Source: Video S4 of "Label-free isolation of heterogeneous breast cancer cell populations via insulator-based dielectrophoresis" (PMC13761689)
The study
The authors build a PDMS microfluidic chip that uses insulator-based dielectrophoresis (forces on cells in a non-uniform AC electric field) and test how it handles different breast cancer cells in continuous flow. Sheath flow focuses the sample before a constriction with triangular insulating structures; downstream the channel divides into a central waste outlet and two side CTC (circulating tumor cell) outlets.

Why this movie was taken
It is the no-field recording of a 1:1 mixture of MDA-MB-231 cells expressing LifeAct-GFP (green) and MCF-7 cells expressing cytoplasmic mCherry (red), in low-conductivity buffer, without blood cells. It is a single view of the outlet region; the waste outlet is labelled at upper right and a CTC outlet at the bottom. The paper gives flow as left to right in its figures. Fluorescence, 10x objective, 5 ms exposure; two-channel frames were about 1.4 s apart, but whether the movie keeps this interval is not stated. Scale bar 100 µm.

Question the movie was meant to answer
How are the two cell types distributed across the outlet region when no electric field is applied?

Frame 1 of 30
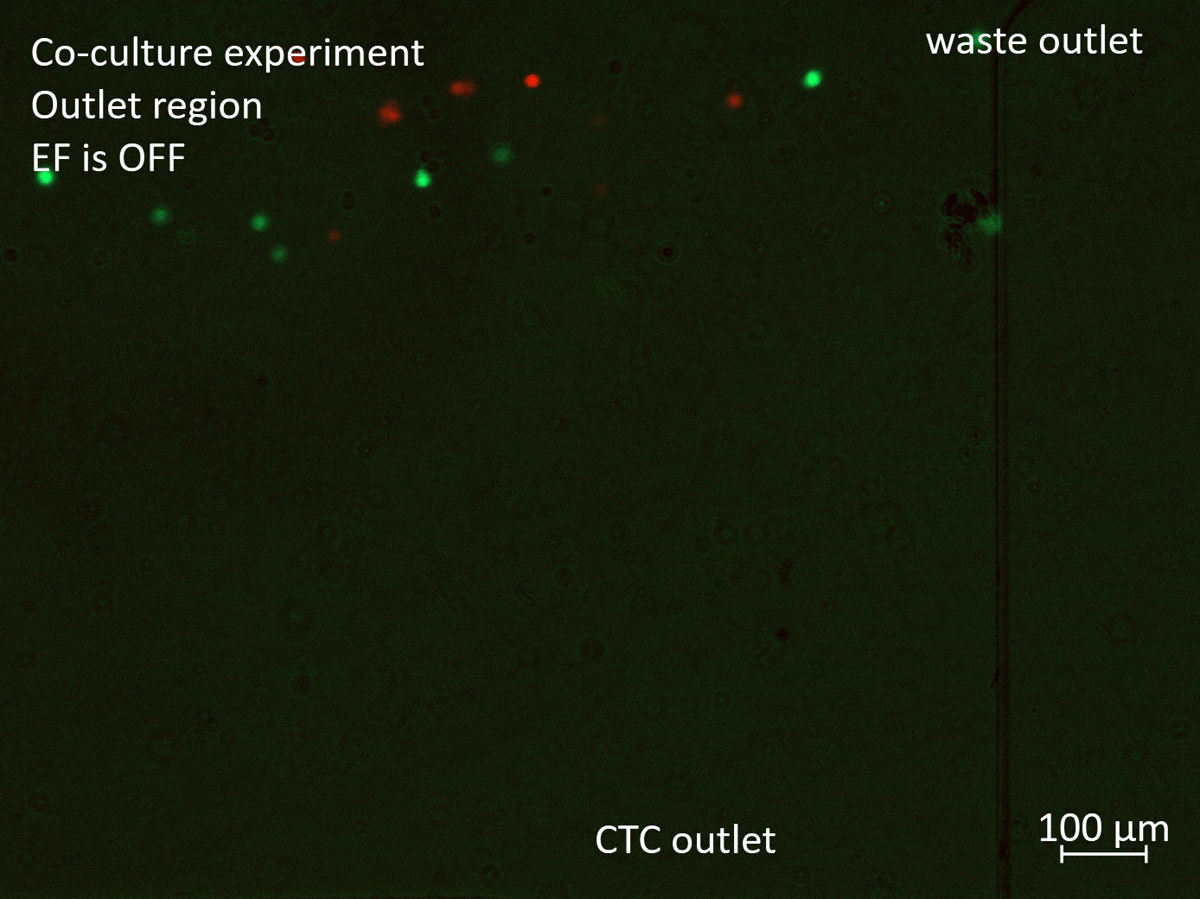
Two human breast cancer lines are suspended here as detached, rounded single cells: MDA-MB-231, mesenchymal-like, with LifeAct-GFP marking F-actin, and MCF-7, more epithelial, with mCherry filling the cytoplasm. In suspension neither can crawl, so the fluid should carry them passively along laminar streamlines, and sheath flow should keep them near the midline that feeds the waste outlet. An AC field would polarise each cell according to its size, membrane capacitance and cytoplasmic conductivity, and the non-uniform field at the insulators could then push it across streamlines. With the field off, this recording tests where flow alone delivers the two lines.

Both lines now occupy the same band on the waste side, with GFP and mCherry cells intermingled, and no clearly fluorescent cell lies in the wide region toward the CTC outlet. That fits hydrodynamic focusing without sorting, although one frame cannot show paths. The cells differ in brightness and sharpness, probably through both expression level and depth in the channel. Some mCherry signals are broad or irregular and could be small MCF-7 clusters, which this cohesive line readily forms, or blurred single cells. One GFP cell sits at the outlet wall beside dark material, perhaps trapped; later frames can test that.

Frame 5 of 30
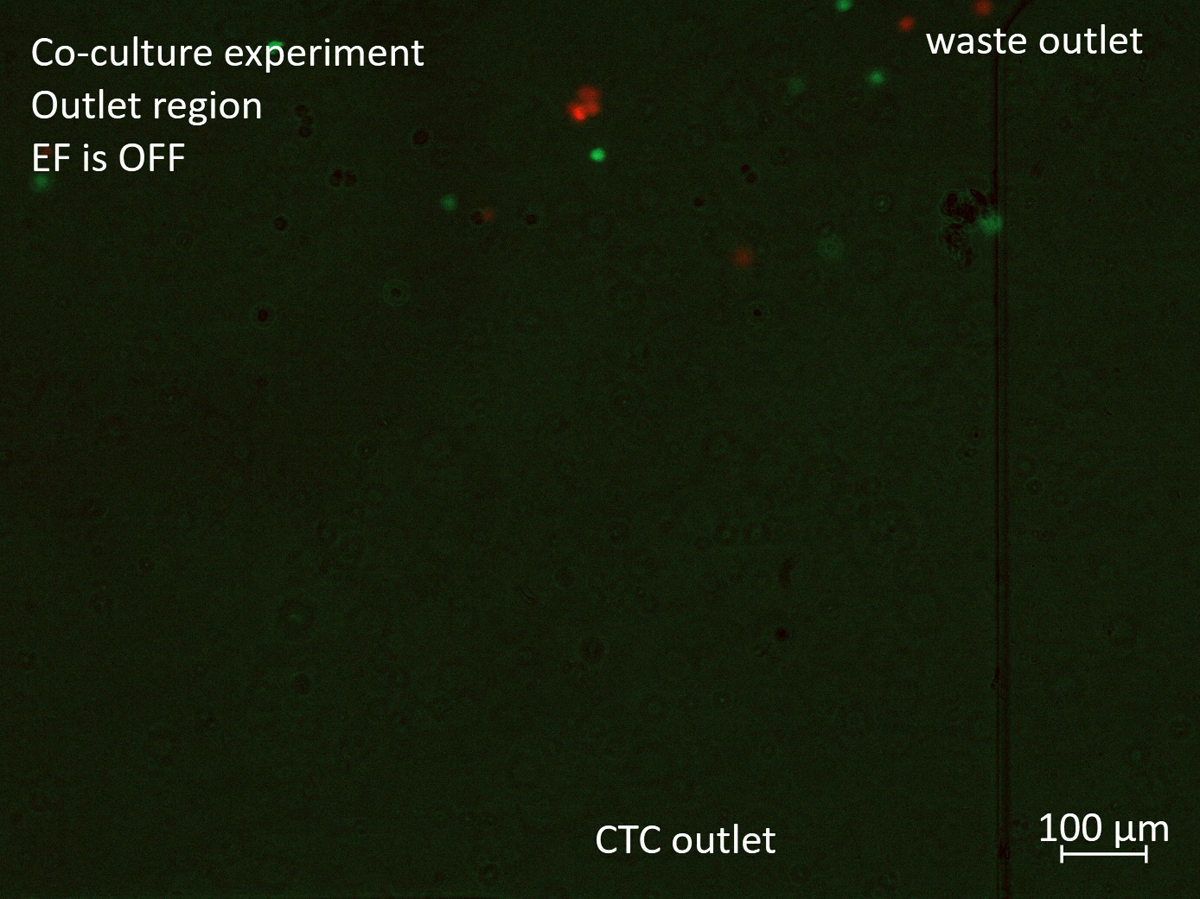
Flow keeps carrying fresh cells of both lines through the waste-side band, and neither line is being sorted. The suspended cells turn over so completely from one frame to the next that no individual can be followed, as expected if they are swept past faster than the sampling. Their GFP:mCherry mix therefore varies with which cells happen to arrive. A few blurred cells of both lines, including one mCherry cell, stray toward the CTC side, but none comes close to that outlet. Cells nearest the outlet wall now lie close to the waste entrance, suggesting that streamlines bend into it.

MCF-7 cells sometimes travel as clusters: one mCherry group now has about three distinct lobes, strengthening the earlier suggestion. E-cadherin adhesion known in this line (PMC6875428) probably holds them together, or dissociation was incomplete.

The GFP cell beside the dark material stays put while others pass, so it is trapped or stuck and says nothing about sorting. Mobile dark round bodies also pass. They show only in the GFP exposure and never under an mCherry signal, so the two reporters are recorded at different moments and the dark bodies are probably MCF-7 cells seen without their mCherry.

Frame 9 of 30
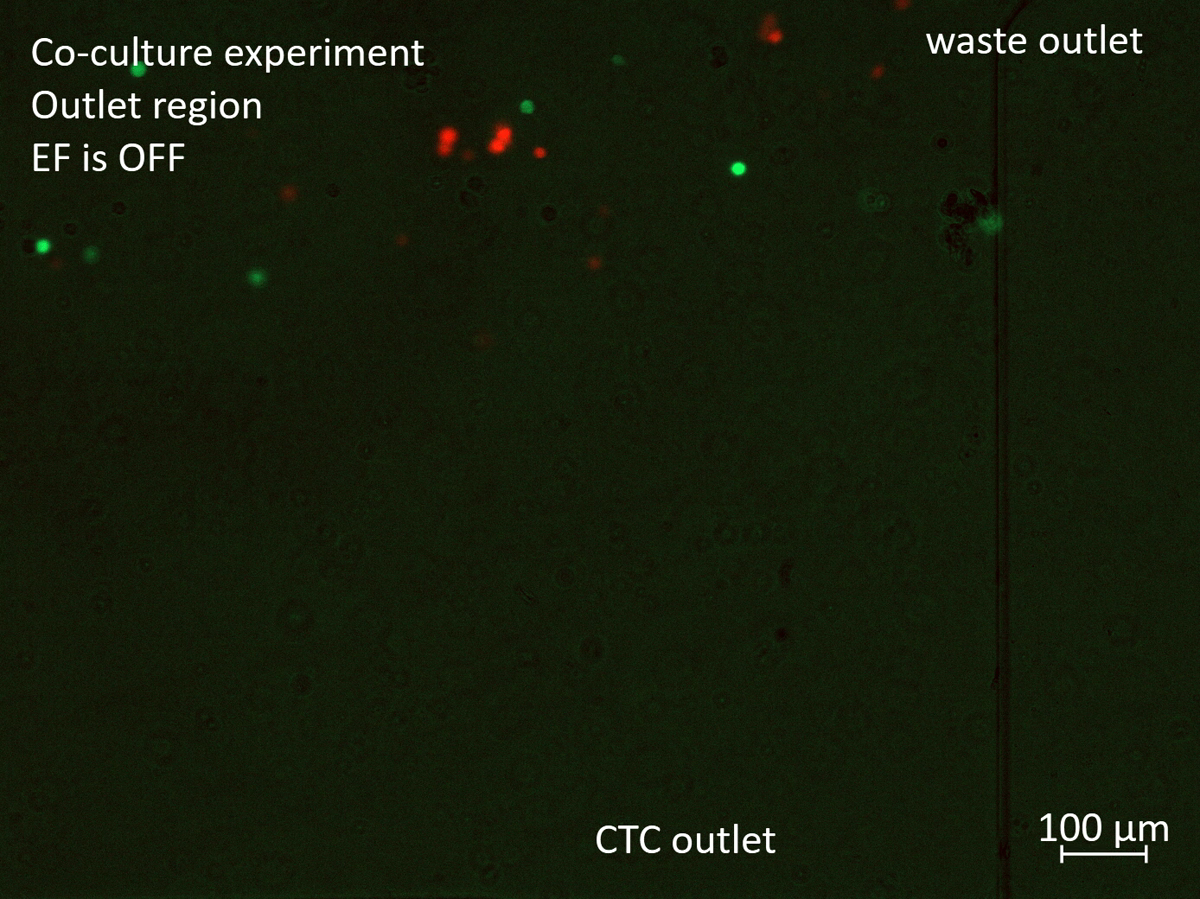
Cells arrive in changing numbers along the band, but the flow's destination does not change. The band's middle stretch almost empties of fluorescent cells while dark round bodies still cross it, then refills by the current frame with a group rich in MCF-7. Chance arrival of a few cells at a time could produce this, and with the field off nothing here should select one line. Most cells of both lines still share the waste-side band. A few faint, defocused cells of each line stray roughly 120-220 µm beyond its edge in the frames just before, still hundreds of micrometres from the CTC outlet.

MCF-7 clustering now looks recurrent: two neighbouring mCherry groups each show two or more lobes, and a third lies nearer the waste entrance, while the LifeAct-GFP MDA-MB-231 cells mostly pass as single round cells. That difference fits stronger cell-cell adhesion in MCF-7. Clusters and singles travel in the same band, so aggregation alone is not visibly diverting cells.

The strays' blur suggests that they travel at depths where focusing is looser. The trapped GFP cell has not moved.

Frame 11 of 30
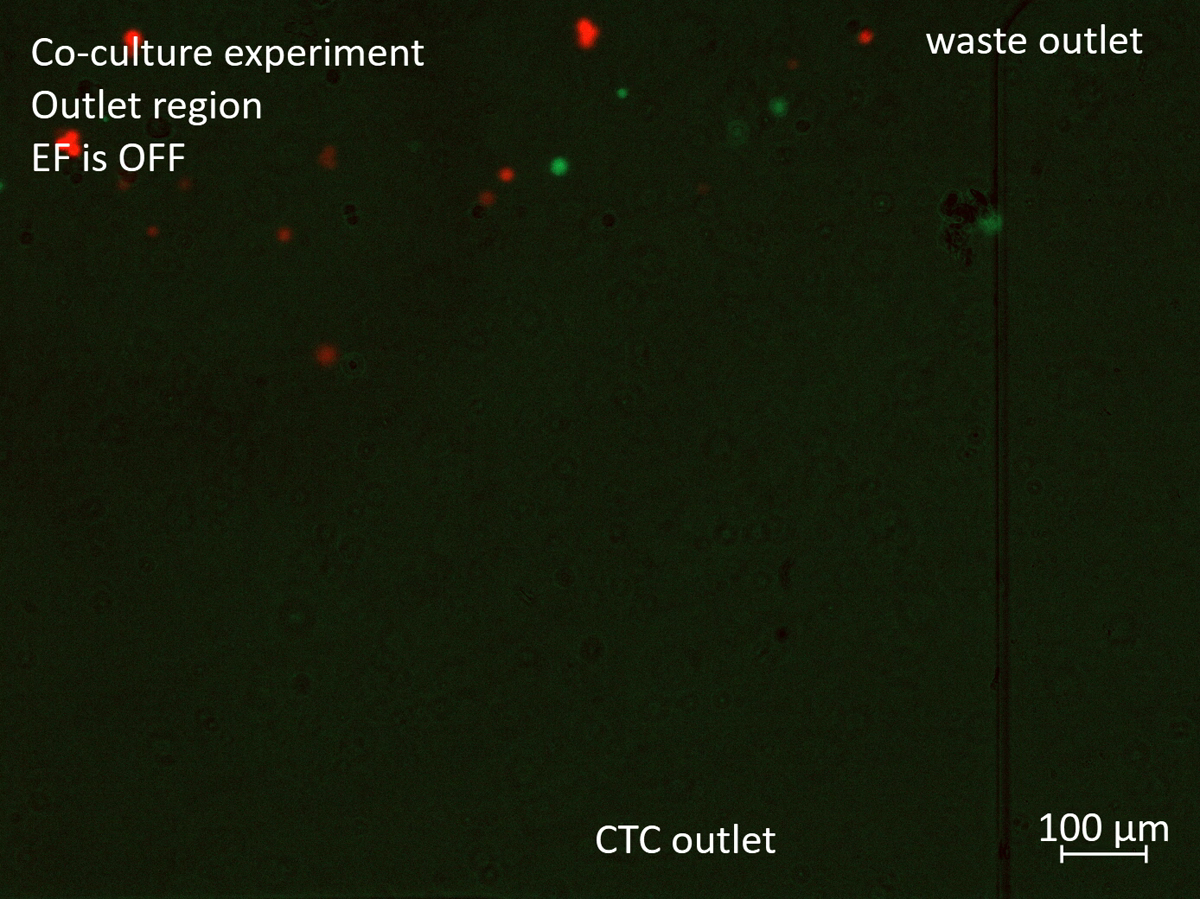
Flow continues to deliver both lines to the waste-side band. The MCF-7 clusters of the previous frame give way first to a mostly dim mixture of single cells, including several LifeAct-GFP MDA-MB-231 cells, and then to another MCF-7-rich batch. Such rapid reversals fit chance arrival of small numbers of cells, not enrichment of one line. Compact mCherry clusters appear again, one well along the band and one near its upstream end, so aggregates keep arriving and still travel with the single cells.

One blurred MCF-7 cell lies roughly 135 µm farther toward the CTC side than its nearest fluorescent neighbour. A dark round body appears close to it, but it belongs to the other exposure and so need not have been beside it. The stray is probably on a loosely focused outer streamline; its later path is unseen, and it is still far from the CTC outlet. Dark pairs and small groups travel within the band in the GFP exposure, matching the mCherry doublets in kind, which supports reading them as MCF-7.

The trapped GFP cell remains in place.

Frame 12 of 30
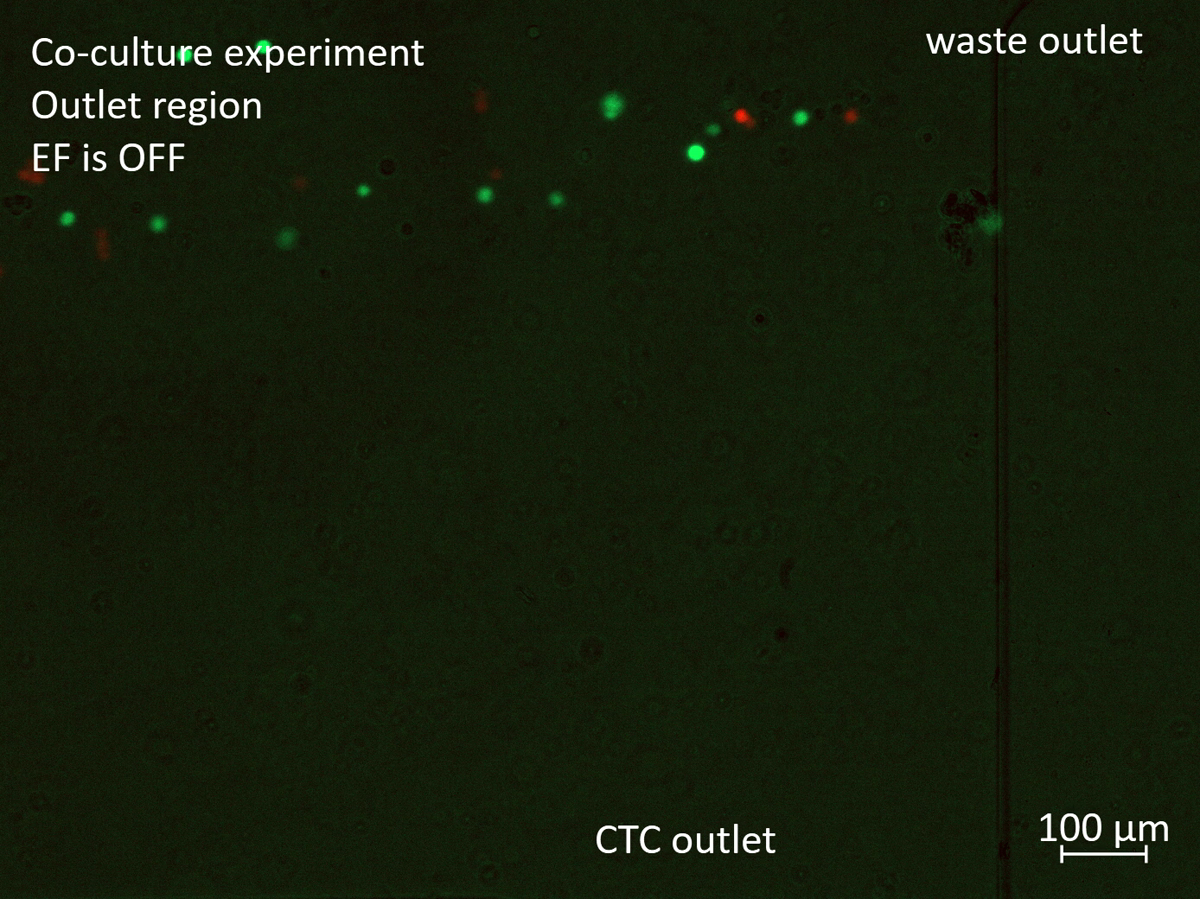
The mix now swings toward MDA-MB-231, yet the cells' destination is unchanged. About a dozen LifeAct-GFP cells replace the MCF-7-rich batch within one frame, while most mCherry signals are dim. A swing this abrupt is within what chance arrival gives when only about ten cells of each line are in view, and it shows that MDA-MB-231 cells, even when abundant, remain in the same waste-side band as MCF-7.

Several GFP cells string out along the band's CTC-side edge, and those nearer the outlet lie progressively closer to the waste entrance, alongside two mCherry signals. Although these are different cells rather than one track, together they strengthen the idea that streamlines converge on the waste outlet and carry both lines equally.

Aggregation may not be exclusive to MCF-7: one large, mottled GFP body could be a small MDA-MB-231 clump or an unusually large cell. A dim, elongated mCherry body is probably a doublet.

The stray MCF-7 cell has left its position by an unseen path, and no fluorescent cell replaces it there.

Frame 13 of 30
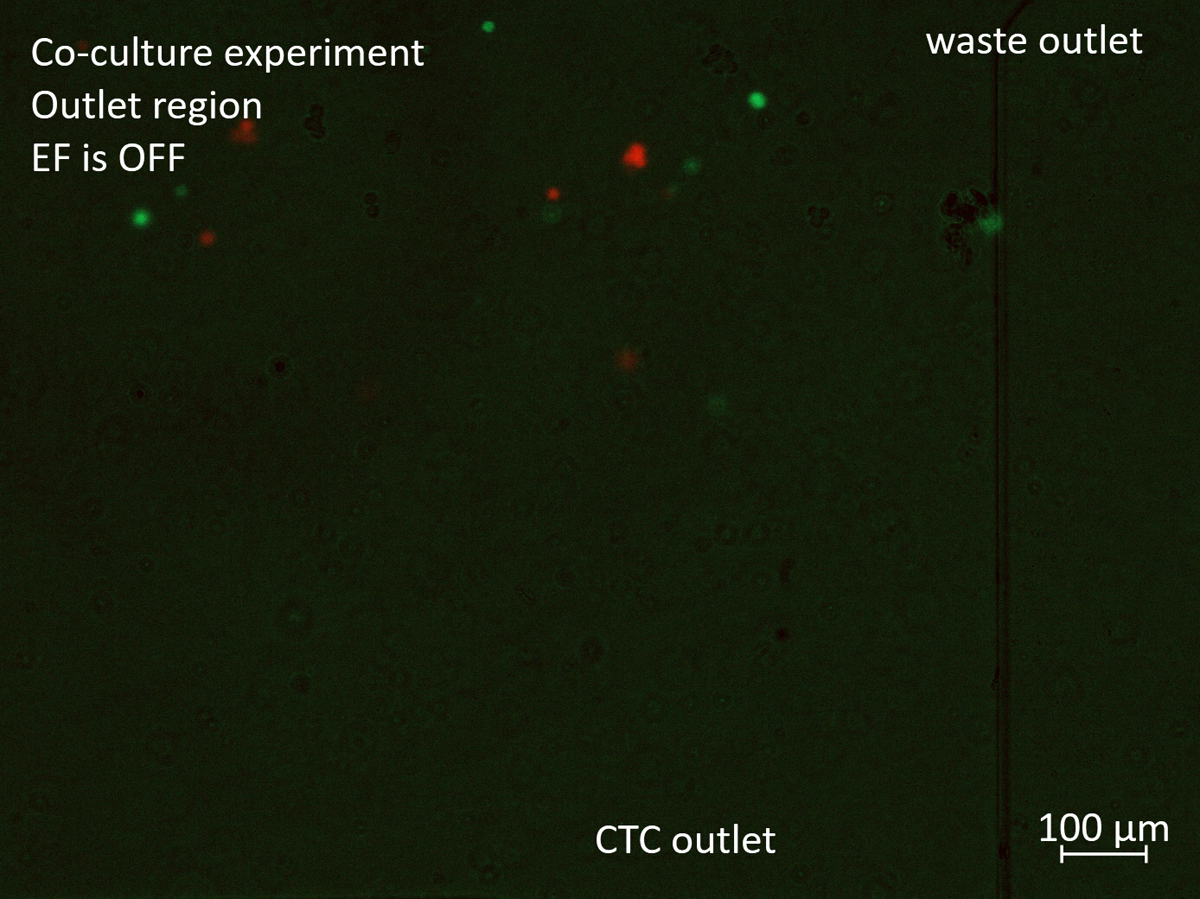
Loose focusing again spills cells of both lines beyond the band, so the straying does not look line-specific. One blurred mCherry MCF-7 cell and one faint LifeAct-GFP MDA-MB-231 cell lie roughly 140-200 µm past the band's CTC-side edge, with dark round bodies and perhaps a very dim mCherry cell at similar offsets farther upstream. Their blur suggests a depth away from the focal plane, where sheath focusing may be weaker. They remain hundreds of micrometres from the CTC outlet.

Most cells still follow the waste-side band, where the MDA-MB-231-rich batch has given way to a sparser mixture. A bright, three-lobed MCF-7 cluster travels mid-band and a dimmer lobed one follows upstream. Several dark groups of about two to four or more bodies also appear within the band in the GFP exposure. No dark body lies under the mCherry clusters, so these groups are probably MCF-7 aggregates caught at the other moment, and they need not mean that mCherry misses cells. The trapped GFP cell is unchanged.

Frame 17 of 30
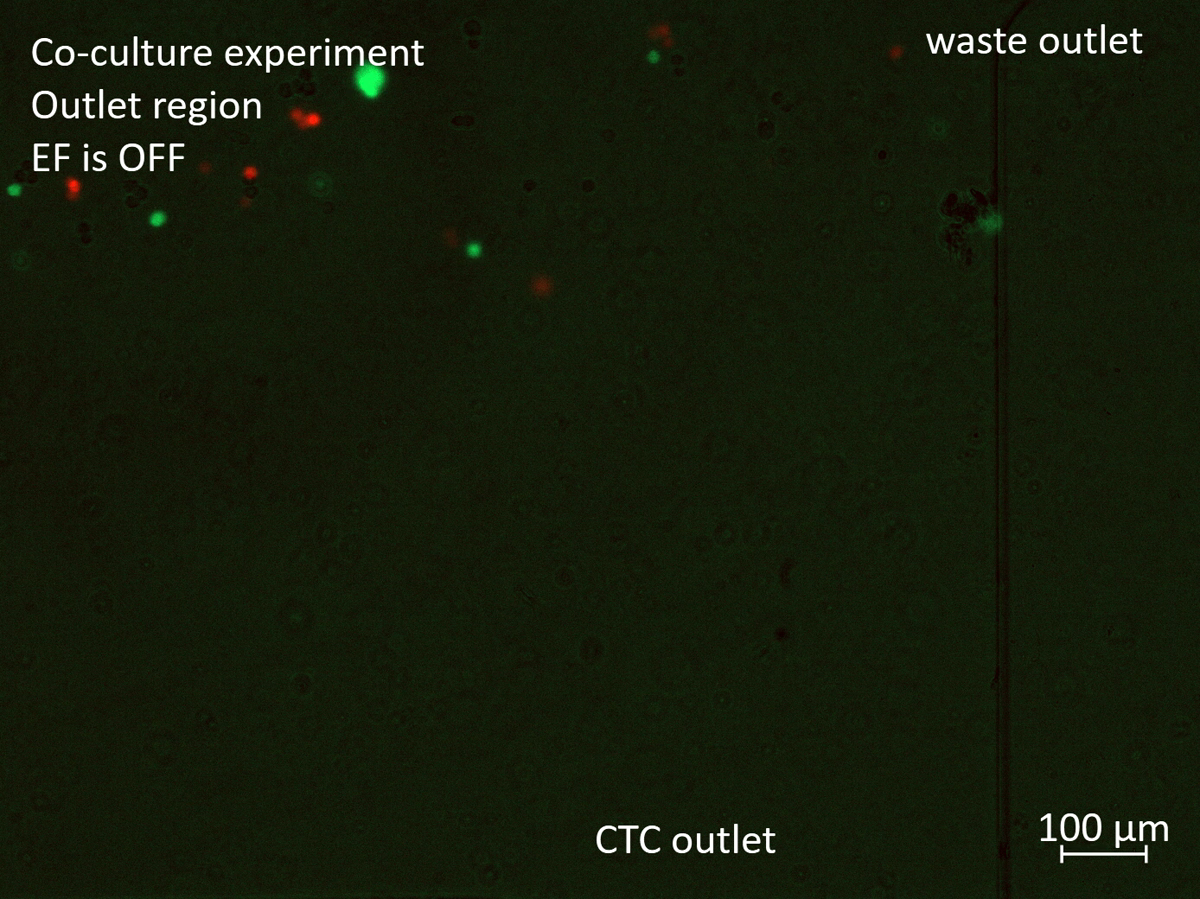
Flow keeps both lines in the waste-side band while the mixture changes from mostly singles to one rich in aggregates. Just before the current frame, a GFP signal and a larger mCherry body overlapped. Because the two reporters are recorded at different moments in a fast flow, this overlap is no evidence that an MDA-MB-231 and an MCF-7 cell were joined.

Now a very bright LifeAct-GFP body about 35-40 µm across, roughly twice the width of nearby single cells, travels in the band. Its slightly lobed outline suggests an MDA-MB-231 clump, though a giant, probably polyploid, cell is possible and saturation may enlarge it. MCF-7 pairs or small clusters appear in the same band, so neither large size nor aggregation visibly diverts cells without the field.

Straying continues at a low level: a faint GFP cell and a very dim mCherry cell lay beyond the band just earlier, and both positions are now empty.

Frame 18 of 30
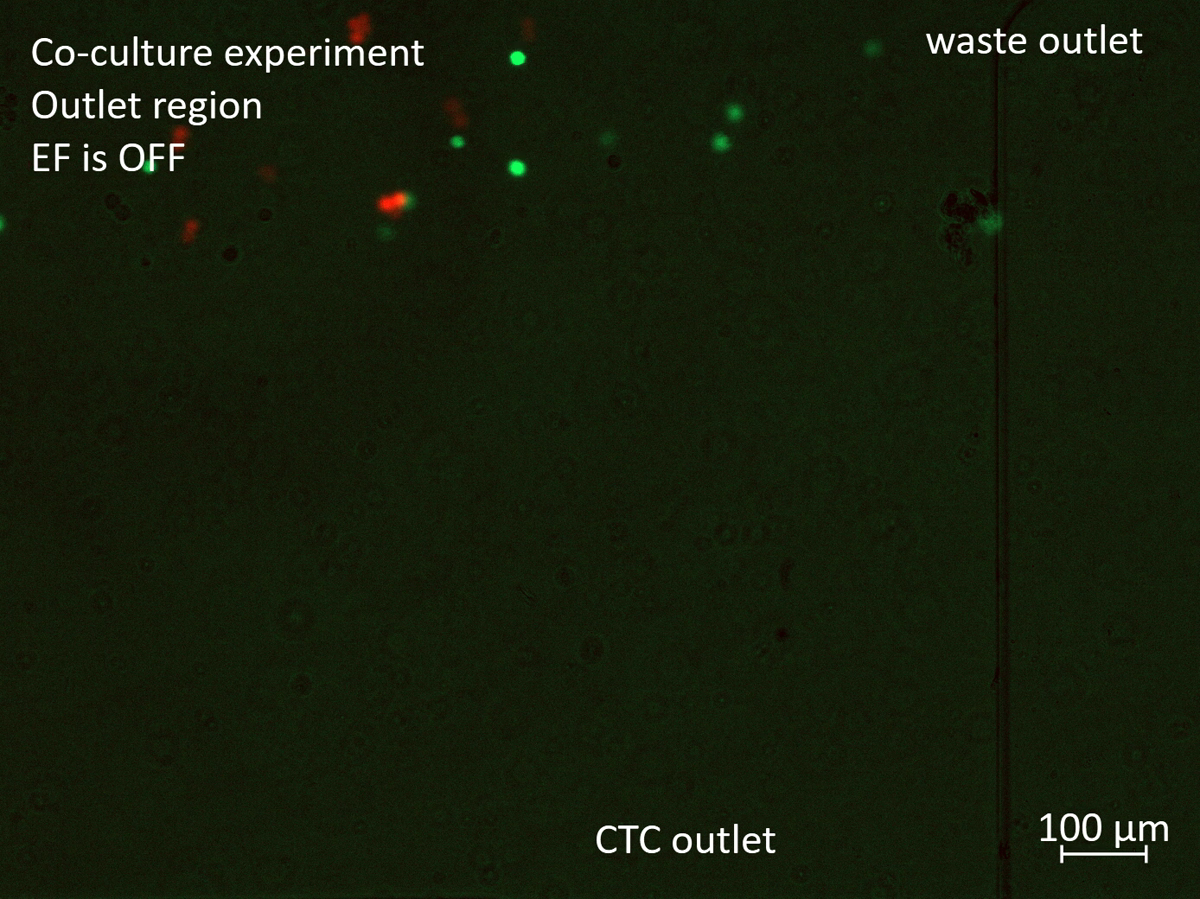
Flow again replaces the whole batch of cells, and both lines stay in the waste-side band. The outsized LifeAct-GFP body has gone within one frame. Its exit is unseen, but nothing like it appears toward the CTC side, so there is still no sign that size alone diverts a body without the field.

A bright mCherry group of two or three lobes, most likely an MCF-7 cluster, now travels mid-band. A dimmer, softer GFP signal overlaps its downstream end, with another faint GFP cell close by, but the two reporters were caught at different moments, so this is a coincidence of position and not a visible MDA-MB-231/MCF-7 aggregate. Other MCF-7 signals are again paired or lobed, while most MDA-MB-231 cells are single and round.

No fluorescent cell strays beyond the band this time, which supports straying being intermittent. The trapped GFP cell is unchanged.

